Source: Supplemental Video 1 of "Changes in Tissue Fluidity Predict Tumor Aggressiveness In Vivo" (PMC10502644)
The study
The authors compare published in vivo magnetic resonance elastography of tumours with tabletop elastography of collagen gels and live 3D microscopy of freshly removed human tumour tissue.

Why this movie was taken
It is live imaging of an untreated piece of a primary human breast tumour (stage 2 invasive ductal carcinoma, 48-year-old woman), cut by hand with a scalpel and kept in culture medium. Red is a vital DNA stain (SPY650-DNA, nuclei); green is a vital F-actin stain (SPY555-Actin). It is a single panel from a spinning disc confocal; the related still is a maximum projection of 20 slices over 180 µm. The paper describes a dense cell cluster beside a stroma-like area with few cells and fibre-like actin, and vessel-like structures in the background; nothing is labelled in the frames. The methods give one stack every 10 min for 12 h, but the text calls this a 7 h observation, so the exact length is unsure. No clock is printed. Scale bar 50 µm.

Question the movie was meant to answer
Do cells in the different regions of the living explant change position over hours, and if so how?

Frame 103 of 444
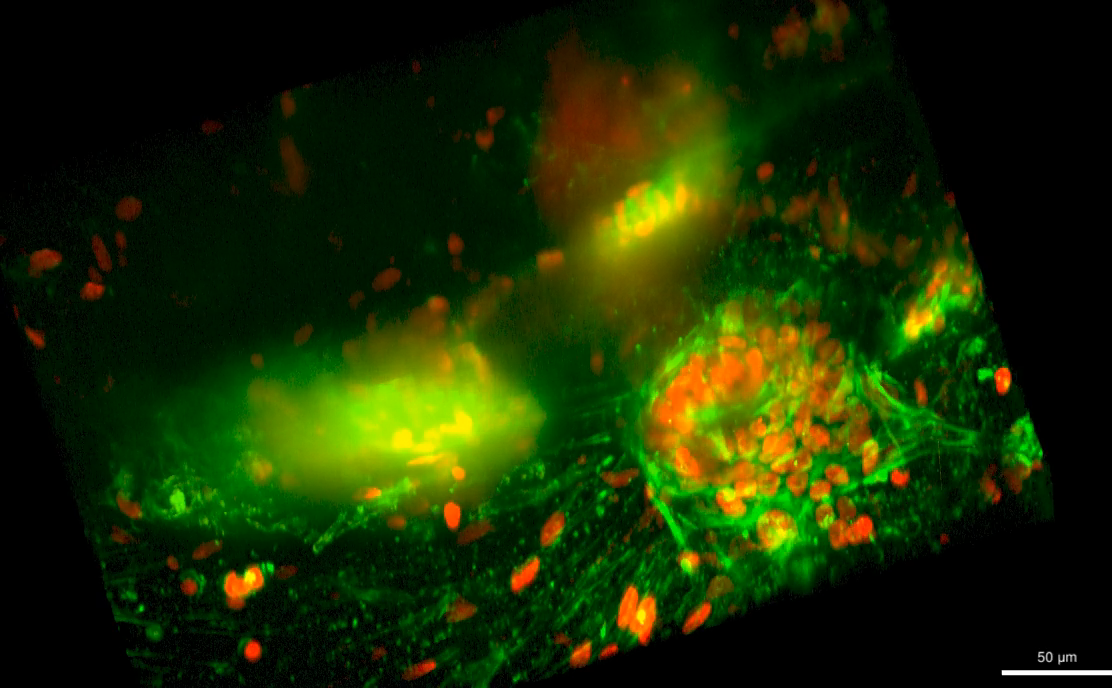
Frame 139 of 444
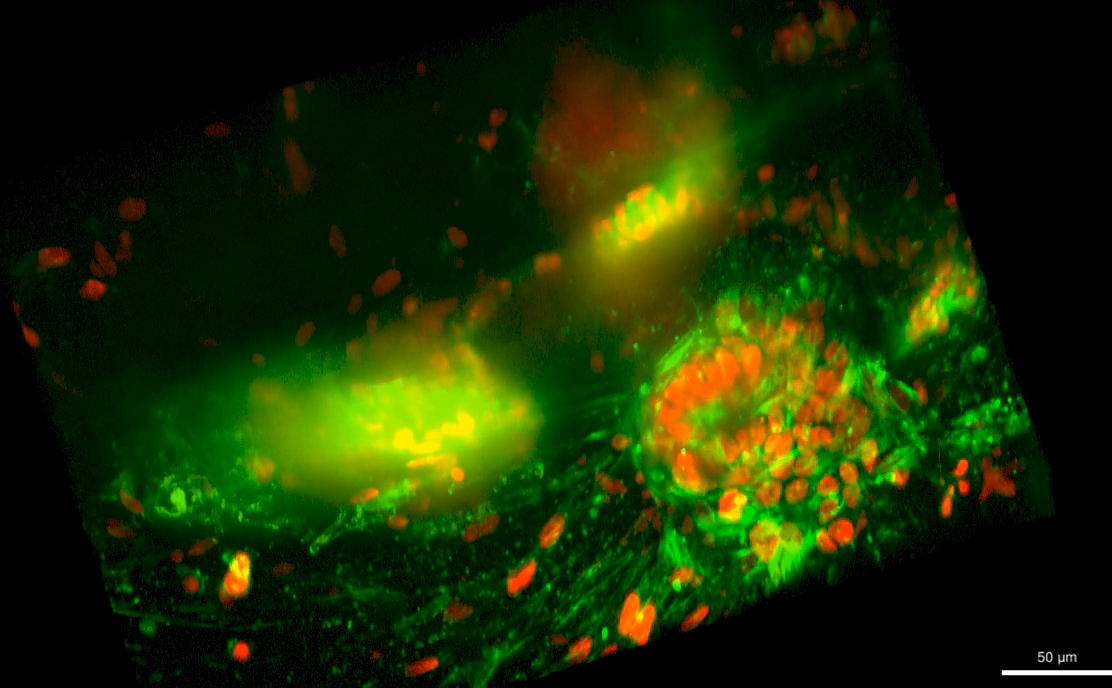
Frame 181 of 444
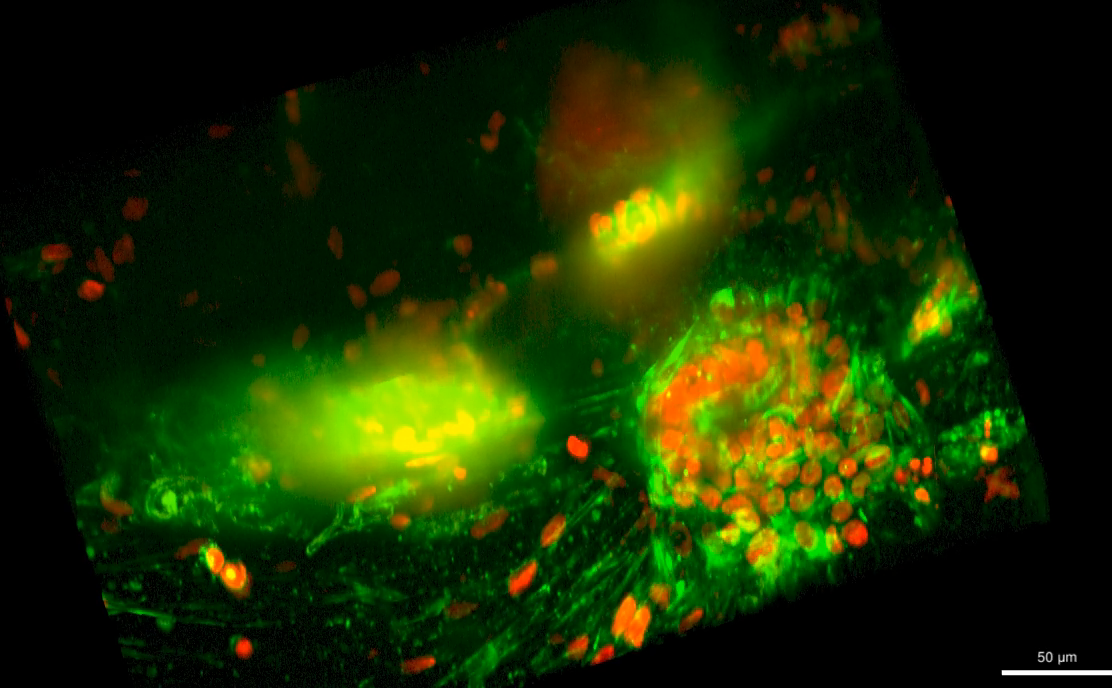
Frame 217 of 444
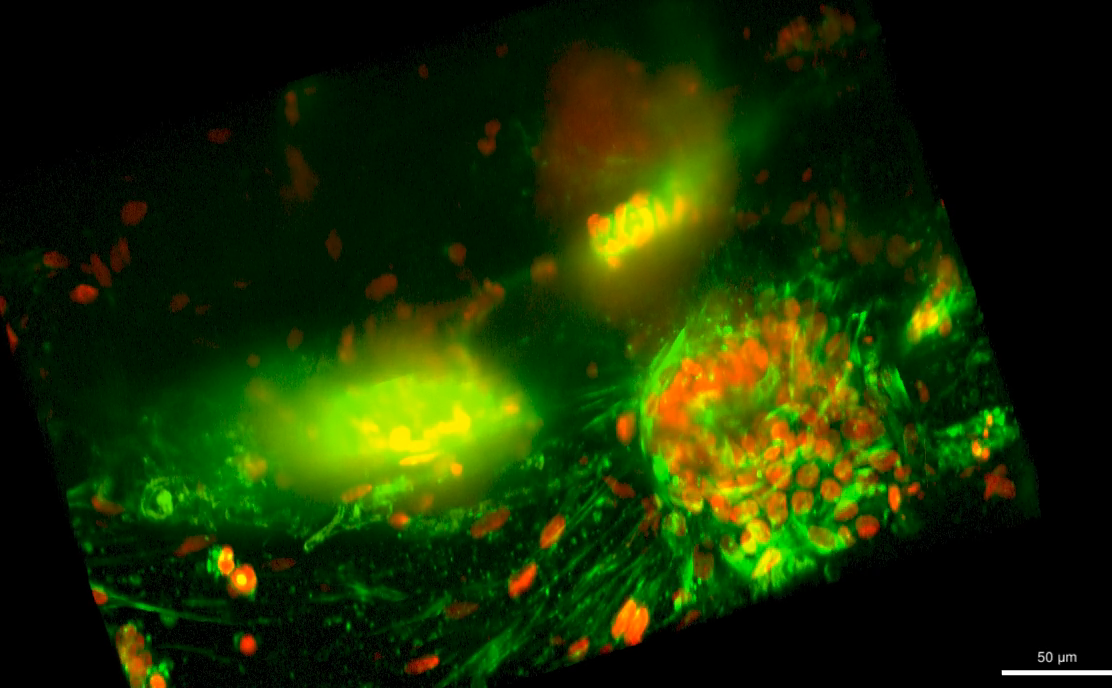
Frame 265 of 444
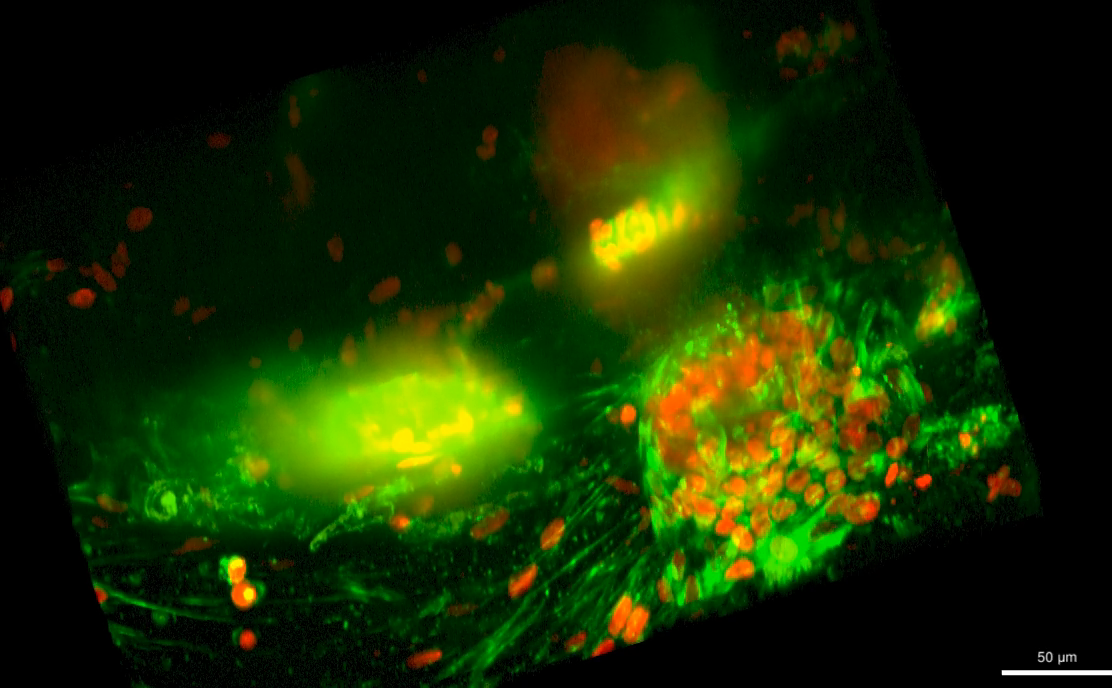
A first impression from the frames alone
Rounder nuclei move more than elongated ones, apparently the reverse of the shape rule for fluid tissue. Seen: the packed arc contains elongated, side-by-side nuclei and keeps its form, while the rounder mosaic nuclei shift and separate. In the stroma, compact round nuclei migrate and most elongated ones stay put. The earlier notes give an hour-scale image correlation of about 0.4 for the arc and 0.2 for the mosaic. Established: in tissue unjamming work, elongated cell and nucleus shapes usually accompany fluid behaviour. Inference: retained epithelial polarity may elongate nuclei without making cells mobile, and stromal cell type may matter more than shape, so shape alone may misclassify local fluidity here.

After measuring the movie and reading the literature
Nuclear shape does not reliably predict movement here
In this living breast tumour piece one side of a gland-like cell cluster rearranges less than the opposite side, but rounder nuclei did not consistently move more than elongated ones once each region, or the paper's other movies, were looked at separately.

Three things could not be tested: nuclear shape in 3D, motion in depth, and cell type. Arc nuclei could not be followed within the stated frames.

What is seen is a quieter and a busier side of one cell cluster. Over an hour the packed arc keeps more of its image pattern than the stroma-facing mosaic in 20 of 21 overlapping stack pairs, even after the mosaic is blurred and clipped to match (0.67 v 0.40; 58 of 67 over the whole movie). Patch matching agrees, 2.65 v about 4 um per hour. Mosaic nuclei move 2.1 um per hour relative to neighbours. Against a special arc, the blur-matched upper cluster is just as steady (arc higher in 10 of 21), and 8 arc tracks are not significantly slower than 41 mosaic tracks (p 0.18).

Arc elongation is half-supported. Radial bars are visible. Eight whole-movie tracks are more elongated than mosaic nuclei (1.63 v 1.36, p 0.02), but the 140 separable objects in the window are hardly so (1.45 v 1.40) and have no radial bias.

Does shape predict motion? In the mosaic it does not (rho 0.04, n=41), though only 1 of 41 nuclei there is strongly elongated. Pooled over regions there is a slight inverse trend (-0.18, n=115), which vanishes when region is removed (0.07). The stroma is mixed: unfiltered, nothing (-0.08, n=45); after small fragments are removed, 7 compact nuclei outpace 22 elongated ones (3.64 v 1.42 um per hour, p 0.006), fading at the strictest size cut. That filter was chosen afterwards and the tests are uncorrected, but it matches what the first reader saw. The fastest automatic track is elongated, and a compact mover changes aspect ratio from 1.1 to 2.1. None of 3 other movies shows the pattern at any size cut.

My reading is that region, and in the stroma probably cell type, carries the contrast. That the cluster is a gland seen partly side-on and partly face-on is an untested inference; tumour sections full of lumen-bearing glands and a tilted rendering make it plausible. Retained polarity remains open, in line with mammary organoid work.

The authors already report moving and still parts of one cluster and plot them, without relating shape to motion. The nearest opened paper for the idea, a review, warns that shape needs calibration and depends on cutting angle. What is left is a mixed, mostly negative test in one tumour: the caution stands, the reversed rule is not supported.

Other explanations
1. Retained polarity makes the arc columnar and slow (first reader). For: slower arc in images; 8 arc tracks more elongated (p 0.02); quiescent polarised v motile low-polarity mammary epithelium (PMC12746711). Against: no polarity marker; track speeds not different (p 0.18); arc only as steady as the blurred upper cluster. 0.35; may coexist.
2. Blur, clipping or depth explains most of the arc's steadiness. For: matching raises the mosaic 0.29 to 0.40; blurred upper cluster equals the arc. Against: 20 of 21 pairs remain higher than the matched mosaic. 0.3.
3. Location beside the cut stroma-facing edge sets motion. For: median flow 1.25 um/h in the mosaic, about 0.35 in the arc. Against: neighbour-relative motion 2.1 um/h. 0.4; may coexist.
4. True inverse shape rule within a cell type. For: size-filtered stroma -0.36 (n=37, p 0.03), mixed types. Against: falls away unfiltered and at >=60 um2; absent in Video 4 stroma; mosaic 0.04. 0.1.
5. Usual positive rule hidden by narrow shape range, projection and noise. For: right edge 0.72 (n=10), arc 0.43 (n=8), the fastest track elongated. Against: other movies flat. 0.2.

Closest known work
PMC10502644 (source; opened): same movie; jammed and unjammed parts of one cluster already reported. Left over: only the negative or mixed shape-motion test.
PMC13583127 (nearest for the idea; opened): review stating nuclear shape can report fluidity in defined systems, needs density and calibration against motility, and that 2D sections distort shape with depth and cutting angle. Same caution; no measurement in this tissue.
PMC12746711 (opened): mammary organoids; quiescent polarised simple epithelium v rearranging low-polarity stratified cells. Same contrast of order and motion; organoids, not about nuclear aspect ratio.
PMC11665421 (opened for its references only): cites Grosser 2021 and Gottheil 2023, which were not found in the corpus and not read.
PMC11226658 (abstract only): shape-driven reentrant jamming in synthetic cell mimics.
PMC10156599 (abstract only): unjamming deforms nuclei and raises their size and rigidity.

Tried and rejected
Watershed segmentation followed mosaic and stroma outlines by eye but failed in the clipped arc. Multi-threshold tracking gave no arc track in the window. High-pass segmentation gave about 5 arc objects per stack, biased to separable ones. The tracker's 11 px gate loses the fastest cells, which biases against compact movers; thresholding followed one site, but identity across gaps at frames 187-193 is uncertain and jumps may join cells. Videos 3 and 4 were rerun with coarser thresholds after the first run stopped. My first statement that shape and motion are unrelated in every region was too broad: size-filtered stroma goes the other way.

